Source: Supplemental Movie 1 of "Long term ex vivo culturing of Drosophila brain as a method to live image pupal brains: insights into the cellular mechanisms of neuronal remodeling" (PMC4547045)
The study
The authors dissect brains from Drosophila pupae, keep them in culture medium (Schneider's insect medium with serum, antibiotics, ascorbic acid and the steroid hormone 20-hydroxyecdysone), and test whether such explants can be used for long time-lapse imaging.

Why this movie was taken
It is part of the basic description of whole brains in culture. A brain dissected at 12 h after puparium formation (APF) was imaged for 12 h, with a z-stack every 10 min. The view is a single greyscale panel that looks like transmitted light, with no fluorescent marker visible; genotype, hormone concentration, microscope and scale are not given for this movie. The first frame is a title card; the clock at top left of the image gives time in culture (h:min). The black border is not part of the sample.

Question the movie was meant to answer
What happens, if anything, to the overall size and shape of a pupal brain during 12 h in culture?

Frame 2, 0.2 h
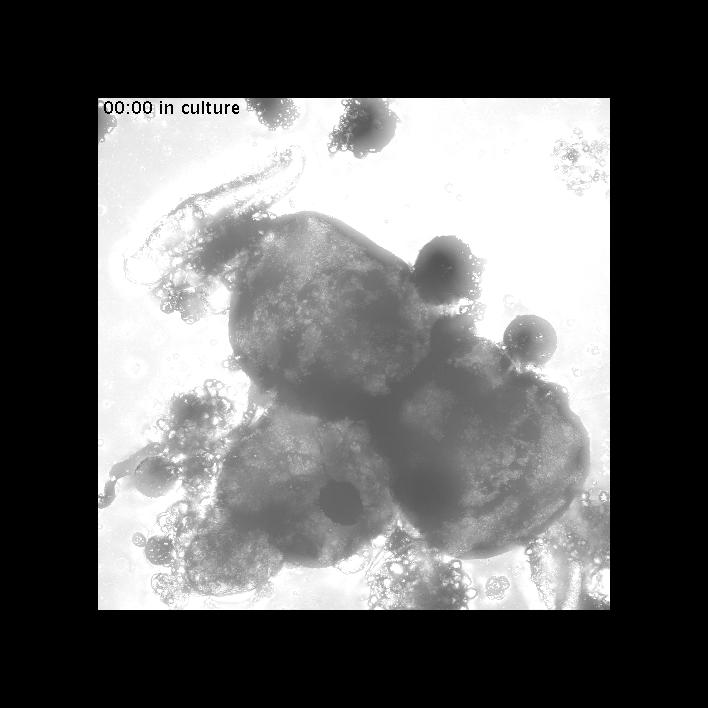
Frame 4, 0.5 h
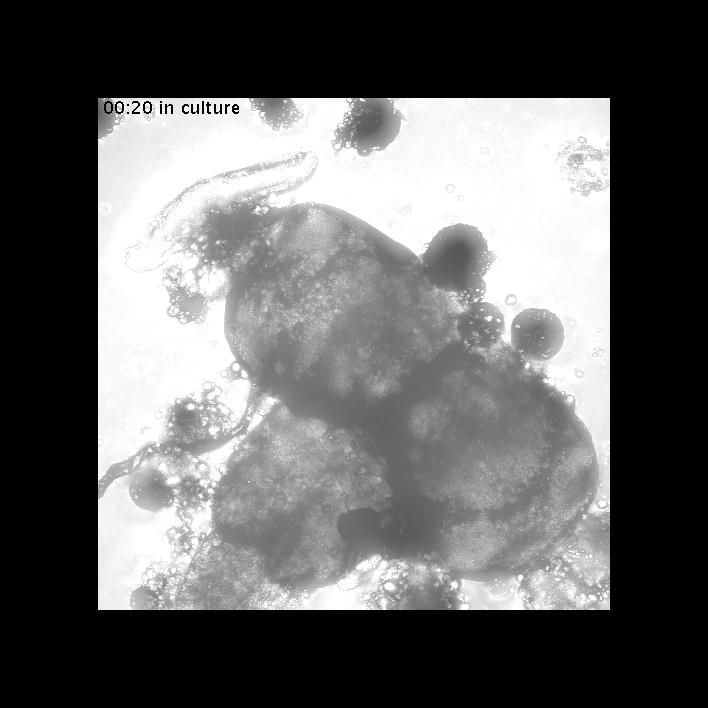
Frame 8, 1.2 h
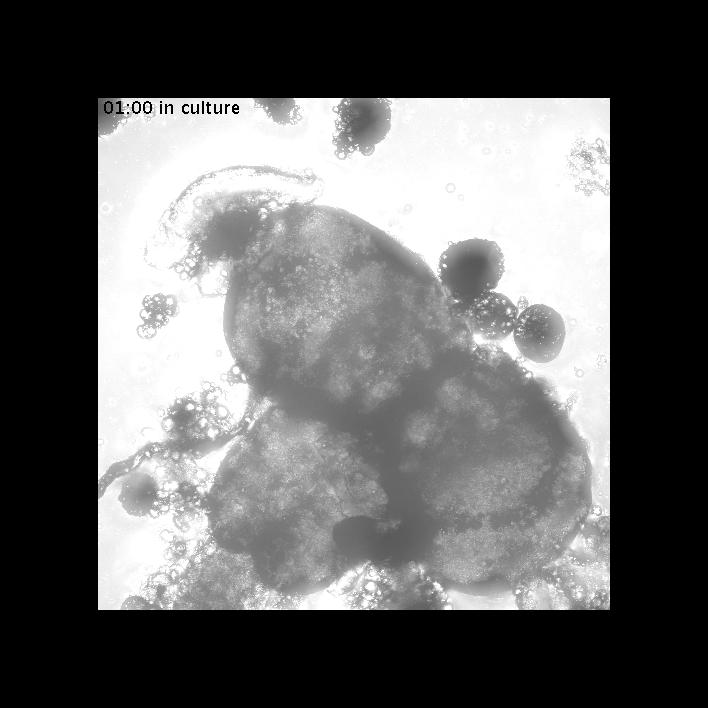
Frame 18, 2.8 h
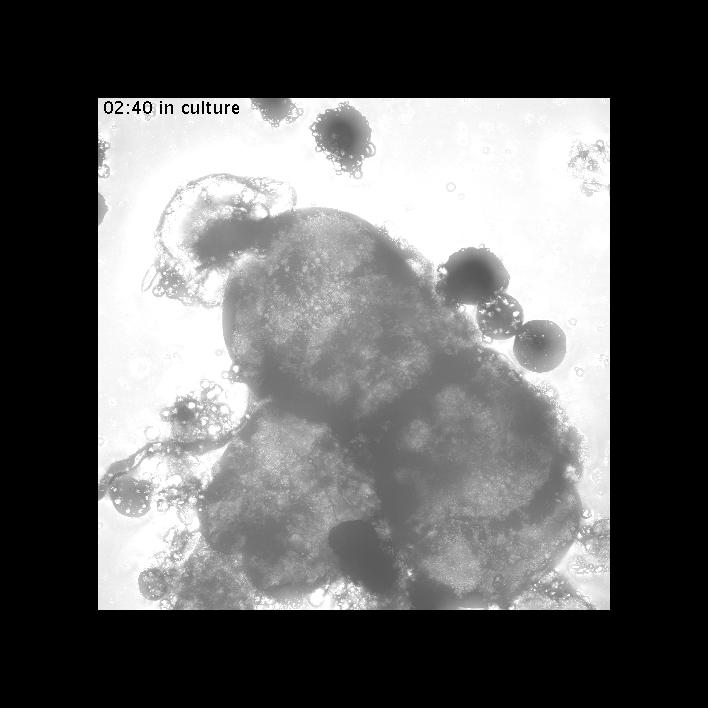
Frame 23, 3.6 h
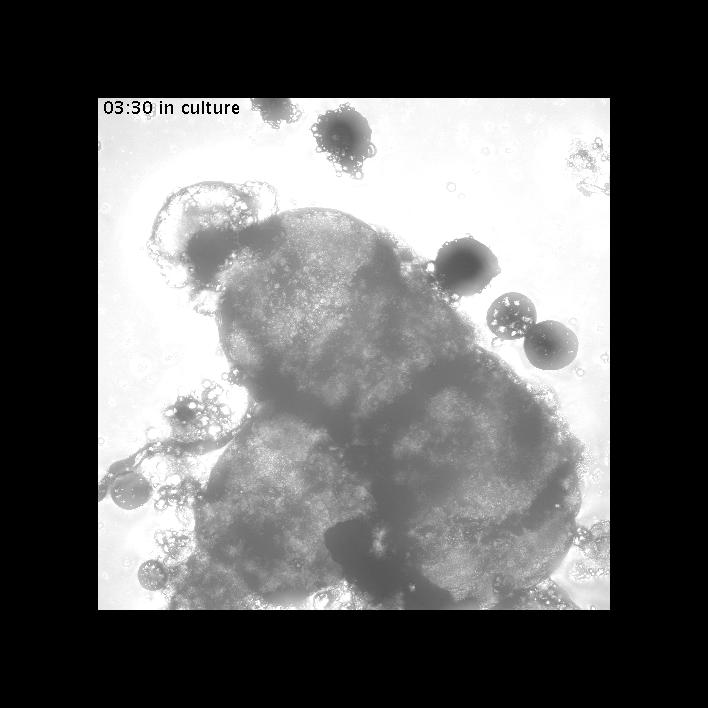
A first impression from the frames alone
Attached sheet curls from an open arc into a nearly closed vesicle, as an epithelium might. Frames show a thin, open strip at 00:00 that bends steadily over a denser base, forms a cup by about 02:30 and looks like a rounded, nearly closed body by 07:00 to 08:30, taking in the loose vesicle cluster. The change is directional and lasts hours, while the hemisphere tip beside it is not pulled along. Established knowledge: eye-antennal discs attach to the optic lobes and disc epithelia can curl or evert through actomyosin contraction and peripodial release. Inference: this may be an eye disc or peripodial sheet reshaping or sealing a torn edge.

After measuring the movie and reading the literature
Leftover flap on fly brain changes outline
In one fly brain kept alive in a dish, a leftover sheet of tissue at its edge changed from a shallow arc to a rounded dome over about four hours, but after the first hour the traced outline could equally come from the sheet tilting or shrinking rather than bending.

A brain dissected at 12 h APF carries a pale, double-contoured sheet on the outer end of one hemisphere. The first reader said it curls from an open arc into a nearly closed vesicle, perhaps as an eye disc would. There is one such sheet in one movie (1 of 1), and no marker, inhibitor or z-slice to settle its identity or mechanism.

The decisive check available went partly against the claim. The outline does get rounder: its fitted radius falls from 137 to 61 px in four hours, and a second trace agrees. But the height of the arc over its chord rises only in the first hour, from 14 to 41 px, and is flat afterwards while the chord keeps shortening. From 1:00 to 2:40, squashing the outline to 0.80 in one direction reproduces the change within tracing noise (1.0 against 1.1 px), and bending at fixed length does not (6.3 px). Tilting, contraction, or loss of the folding end from the trace would all do this. In the first hour bending fits better than tilting the initial outline (4.6 against 10.6 px), though neither reaches noise, and a strongly tilted starting view would do as well (4.2 px). That is also when the brain settles: its texture shifts, and the protocol warns of Z movement.

Something does deform. A rigid in-plane move is excluded, and by eye the right end folds over as a separate flap from about three hours. The late body is a dome plus this flap, not one closing vesicle. Change is largely over by 4-5 h. The loose cluster is lost from view beside the base; it is not visibly swallowed.

The sheet is probably disc tissue. The authors call complete disc removal time-consuming and show that leftovers impair pruning. Disc eversion in explants is known for the wing, with an ecdysone-driven curvature change that needs ROCK. I therefore keep active disc morphogenesis as the leading account, at about 0.4, with tilting or settling at 0.3 and passive relaxation at 0.2.

The source paper uses the movie for brain growth and does not report the sheet in the text passages, figures 1, 2 and 4 or supplement examined. The wider point, that an eye disc might begin to cup without the hydrostatic pressure thought to shape the pupal retina, is not excluded but rests on the least reliable hour of one movie. I rate it low: at best a new case of known disc behaviour.

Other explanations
1) Tilting, settling or rotation of a curved shell as the main cause: about 0.3. For: supplement says brains settle and move in Z in the first hours; early texture change; squash fit at noise for frames 8-18 and 8-26. Against: the first hour needs an extreme tilt (0.26) and still leaves 4.2 px; the far hemisphere is steady from frame 12 (NCC 0.93-0.95) although the sheet could move alone; the folded right flap is not rigid.
2) Passive recoil, slow viscous relaxation or swelling of a cut sheet: about 0.2. For: decelerating from dissection onward (211 min). Against: slow for elastic recoil (inference). No poisoned control.
3) In-plane contraction after the first hour, active or passive: fits the outline as well as tilt does; it is shared between the main account and rival 2.
4) Rounding up of dying tissue: about 0.08. Blebs and vesicles present; contours stay clear to frame 43.
5) Focus, splicing or display artefact: about 0.02.
6) Sealing of a torn edge: untested, z closure cannot be seen.

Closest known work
Nearest: PMC11637009 (passages opened): wing disc eversion, triggered by ecdysone, can occur in explant culture without outside forces. Same: hormone-stage disc changing shape in culture. Differs: wing pouch, late larva to 6 h APF, identified tissue in 3D. Left as new: at most an unmarked, probably eye-disc remnant doing something similar at 12 h APF.
PMC13728232 (passages opened): explanted wing disc turns concave to convex under ecdysone, suppressed by ROCK or MMP inhibitors, with a 5-min snap. Differs: wing, abrupt.
PMC13319490 (passages opened): pupal retina becomes a convex cup, general curvature around 20 h APF, thought to be driven by hydrostatic pressure (cites Lancaster et al. 2025, searched for and not found). Differs: in vivo, identified retina.
PMC5042436 (passages opened): larval eye discs on hemi-brains cultured up to 18 h before evagination; cites older in vitro evagination work.
PMC10084860 (not opened, search opening only): peripodial epithelium preserves retinal shape.

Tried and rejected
My own earlier reading that continued bending after 2:00 argues against tilt: withdrawn, because sagitta is flat after 1:00 and a squash fits at noise. Constant 30-33 px spacing as evidence against tilt: withdrawn. Phase-correlation on debris as drift reference: jumped with moving clumps. First minimal-path trace: unstable tangents, dived into the cleft from frame 20. Hemisphere-tip circle fit as control: failed. Automatic radius after about frame 30: confounded by the second lobe. Engulfed cluster: not shown. Videos 2-4 as controls: no disc in view.

